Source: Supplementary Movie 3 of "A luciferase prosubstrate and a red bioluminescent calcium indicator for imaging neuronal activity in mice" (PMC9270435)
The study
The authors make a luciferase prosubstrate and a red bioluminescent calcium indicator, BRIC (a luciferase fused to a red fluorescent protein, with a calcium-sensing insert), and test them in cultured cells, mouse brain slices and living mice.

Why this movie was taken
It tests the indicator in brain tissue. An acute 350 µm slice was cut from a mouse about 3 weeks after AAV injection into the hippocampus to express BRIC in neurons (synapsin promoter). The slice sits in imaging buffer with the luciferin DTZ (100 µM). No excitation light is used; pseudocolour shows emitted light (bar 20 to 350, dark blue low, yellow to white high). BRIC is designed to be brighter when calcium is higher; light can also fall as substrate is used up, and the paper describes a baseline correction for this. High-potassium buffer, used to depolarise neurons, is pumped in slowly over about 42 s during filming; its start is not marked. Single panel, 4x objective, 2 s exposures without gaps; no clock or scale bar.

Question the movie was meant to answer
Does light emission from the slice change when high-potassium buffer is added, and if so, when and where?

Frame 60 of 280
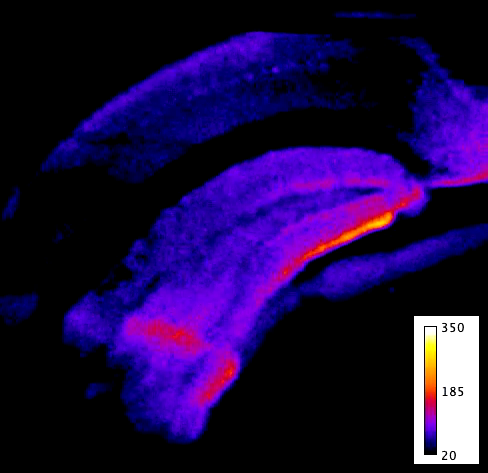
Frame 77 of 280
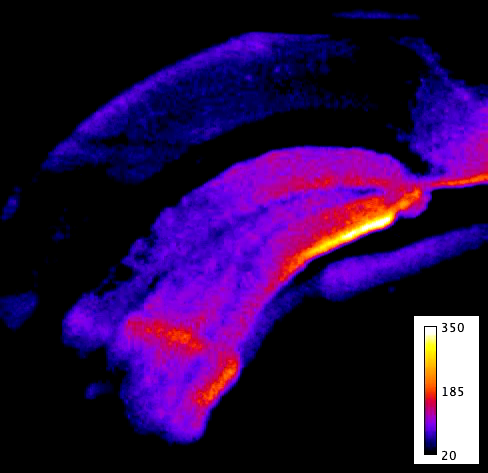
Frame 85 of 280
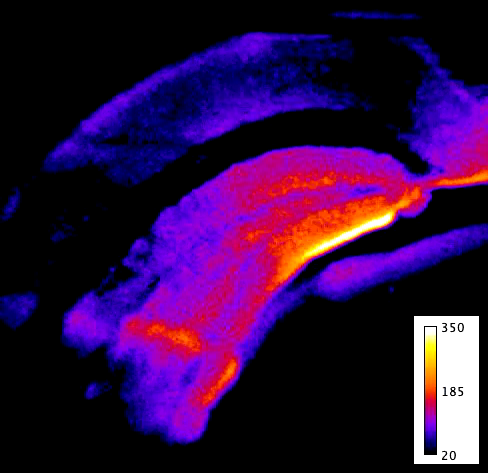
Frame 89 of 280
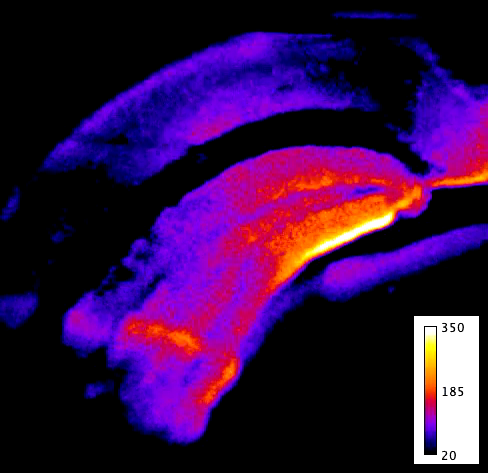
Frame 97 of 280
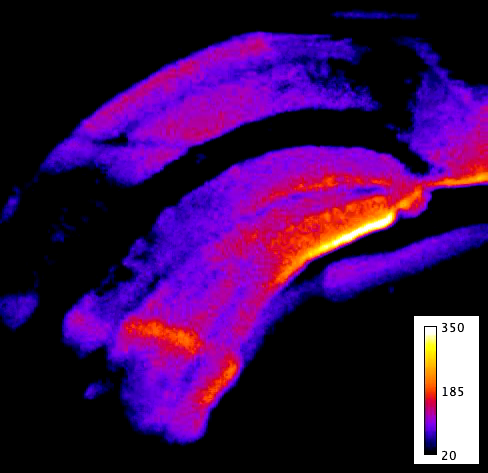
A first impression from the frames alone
The whole arch switches on abruptly within a few seconds, though potassium is supplied slowly. Frames: after tens of seconds of slow gain, the arch brightens steeply between frames 74 and 80, with only a few seconds between crown and outer arch. Inference: a slow ramp turning into an abrupt, wide response implies a threshold shared across millimetres of tissue. A synaptically synchronised discharge (seizure-like burst) could do this; spreading depolarisation at its usual speed could not unless it started at many points. Hippocampus and cortex may therefore have answered the same bath with two different kinds of event.

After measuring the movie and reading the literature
Potassium jump sweeps hippocampal layers rather than synchronised
In one mouse brain slice given extra potassium, a calcium-sensitive glow rises slowly and then jumps in part of the hippocampus, but the jump passes from upper to deeper layers over up to about 8 seconds instead of happening everywhere at once; what drives it was not tested.

What decides the cause was not tested: there is no electrical record, drug, repeat slice or known fluid inlet. This report covers one event in one slice.

The first reader saw the hippocampal arch switch on abruptly and nearly everywhere, and took that as favouring a synchronised discharge and excluding ordinary spreading depolarization.

The abrupt change is real. After a slow gain from about frame 52, CA1, dentate and mid-arch steepen about three- to nine-fold between frames 74 and 80, and odd and even frames agree. But it is not the whole arch. A clear jump at frames 74-82 fits 339 of 824 sites: 325 of 498 in the medial part, 14 of 326 in the lateral part, where the light mostly climbs gradually.

Nor is it simultaneous. Outer CA1 leads the deeper dentate belt in 15 of 15 image columns, by 4 frames (8 s) laterally and little more than 1 frame medially. A simulated simultaneous jump with the movie's own noise gave about a third of the observed spread and almost no gradient. The kymograph shows the slant.

Some measurements resist a simple wave. CA1 itself turns on within one frame along about 110 pixels; correlation finds no lag between CA1 and medial dentate; the order turns back in the lower part of 4 of 8 columns; each place takes about 17 s to rise. Encoding steps shared by several regions limit fine timing, most of all in cortex.

The overall front speed, about 4-5 mm/min on an inferred scale, lies within published spreading depolarization in hippocampal slices, and is much slower than ictal fronts at about 0.5 mm/s. So the reader's refuting condition, a front at a few mm/min, is met. The delayed distance across layers is about 0.6 mm, not millimetres.

I favour a potassium-triggered, spreading-depolarization-like wave at 45%, but uneven arrival of potassium or regional thresholds is close at 38%. Cultured neurons jump within one frame on potassium, so abruptness alone proves neither network nor wave.

The paper plots only a smooth average of 16 areas from 5 slices, with flat BREP controls; other slice figures show expression only. The nearest paper I opened, PMC8663723, already describes such ordered fronts with electrical proof. What remains is a modest new example, seen by bioluminescence. Moving the inlet or rotating the slice would separate the two leading accounts: a fluid front should follow the inlet, a tissue wave the layers.

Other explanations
1. Passive: potassium reaches regions at different times or they differ in threshold, with no self-propagating wave (about 38%). For: cultured neurons jump in one frame on potassium, so abruptness needs no tissue wave; broadside onset along CA1; inlet unknown. Against: sharp kink after tens of seconds of slow gain; speed in the spreading-depolarization range. Neither is decisive. Movie 2's delivery was not the slow pump, so it is a weak control.
2. Seizure-like synchronous discharge, the first reader's favourite (about 12%). For: simultaneous CA1 strip, zero correlation lag to medial dentate. Against: layer delays up to 4 frames (8 s); published slice ictal fronts have a median 0.52 mm/s, which would cross about 0.6 mm in about 1 s; local rise about 17 s. A discharge beneath a wave is not excluded.
3. Optical or encoding artefact as the main cause (about 5%). For: shared steps, fading fine detail from frame 33, drift 1.7 px. Against: layer order, 2-2.7-fold amplitude, agreement of odd and even frames; calcium-insensitive BREP slices stay flat on average.

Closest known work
Nearest: PMC8663723 (opened). Spontaneous spreading depolarization in mouse hippocampal slices, 4.4 mm/min CA3 to CA1, 2.8 in dentate. Same: tissue, ordered front, speed range. Differs: 0 Mg/5 mM potassium, intrinsic optical signal, electrical proof. Left as new: only that a bioluminescent calcium indicator movie of a slow high-potassium load shows an ordered front, in one slice, mechanism unproved.
PMC9410770 (opened): slice model with local potassium trigger; range 1.7-9.2 mm/min. Differs: simulation.
PMC8094470 (opened): 350 um rat slices; whole-bath osmotic or ischaemic stress, 4.24 and 2.15 mm/min in cortex. Differs: trigger, no calcium.
PMC8797236 (opened): ictal discharges in rat slices, median 0.52 mm/s. Differs: faster event.
PMC12540463 (opened): potassium microinjection still evokes spreading depolarization in mouse CA1 under channel blockers, so the reader's blocker test may not separate the cases. Differs: electrodes, local trigger.
PMC12351538 and PMC12791009: seen in search only, not opened.

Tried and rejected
A textbook palette was replaced by the movie's own colour bar. Half-rise maps mix slow and fast phases, so ramp-plus-jump fits were used. Lag correlation gave 0 frames to medial dentate/hilus, 3 to lateral dentate and outer arch, 2 to low arch: it supports the lateral delay but not a delay to medial dentate. One plane wave for the whole hippocampus was dropped (weak strips, order turning back). Two different event types in hippocampus and cortex: cortex also has a moving, slower front, but its fine timing coincides with shared steps, so I claim neither sameness nor difference. Pump start could not be fixed; fading detail from frame 33 is only a hint. Searches found no bioluminescent slice wave, which does not prove there is none.

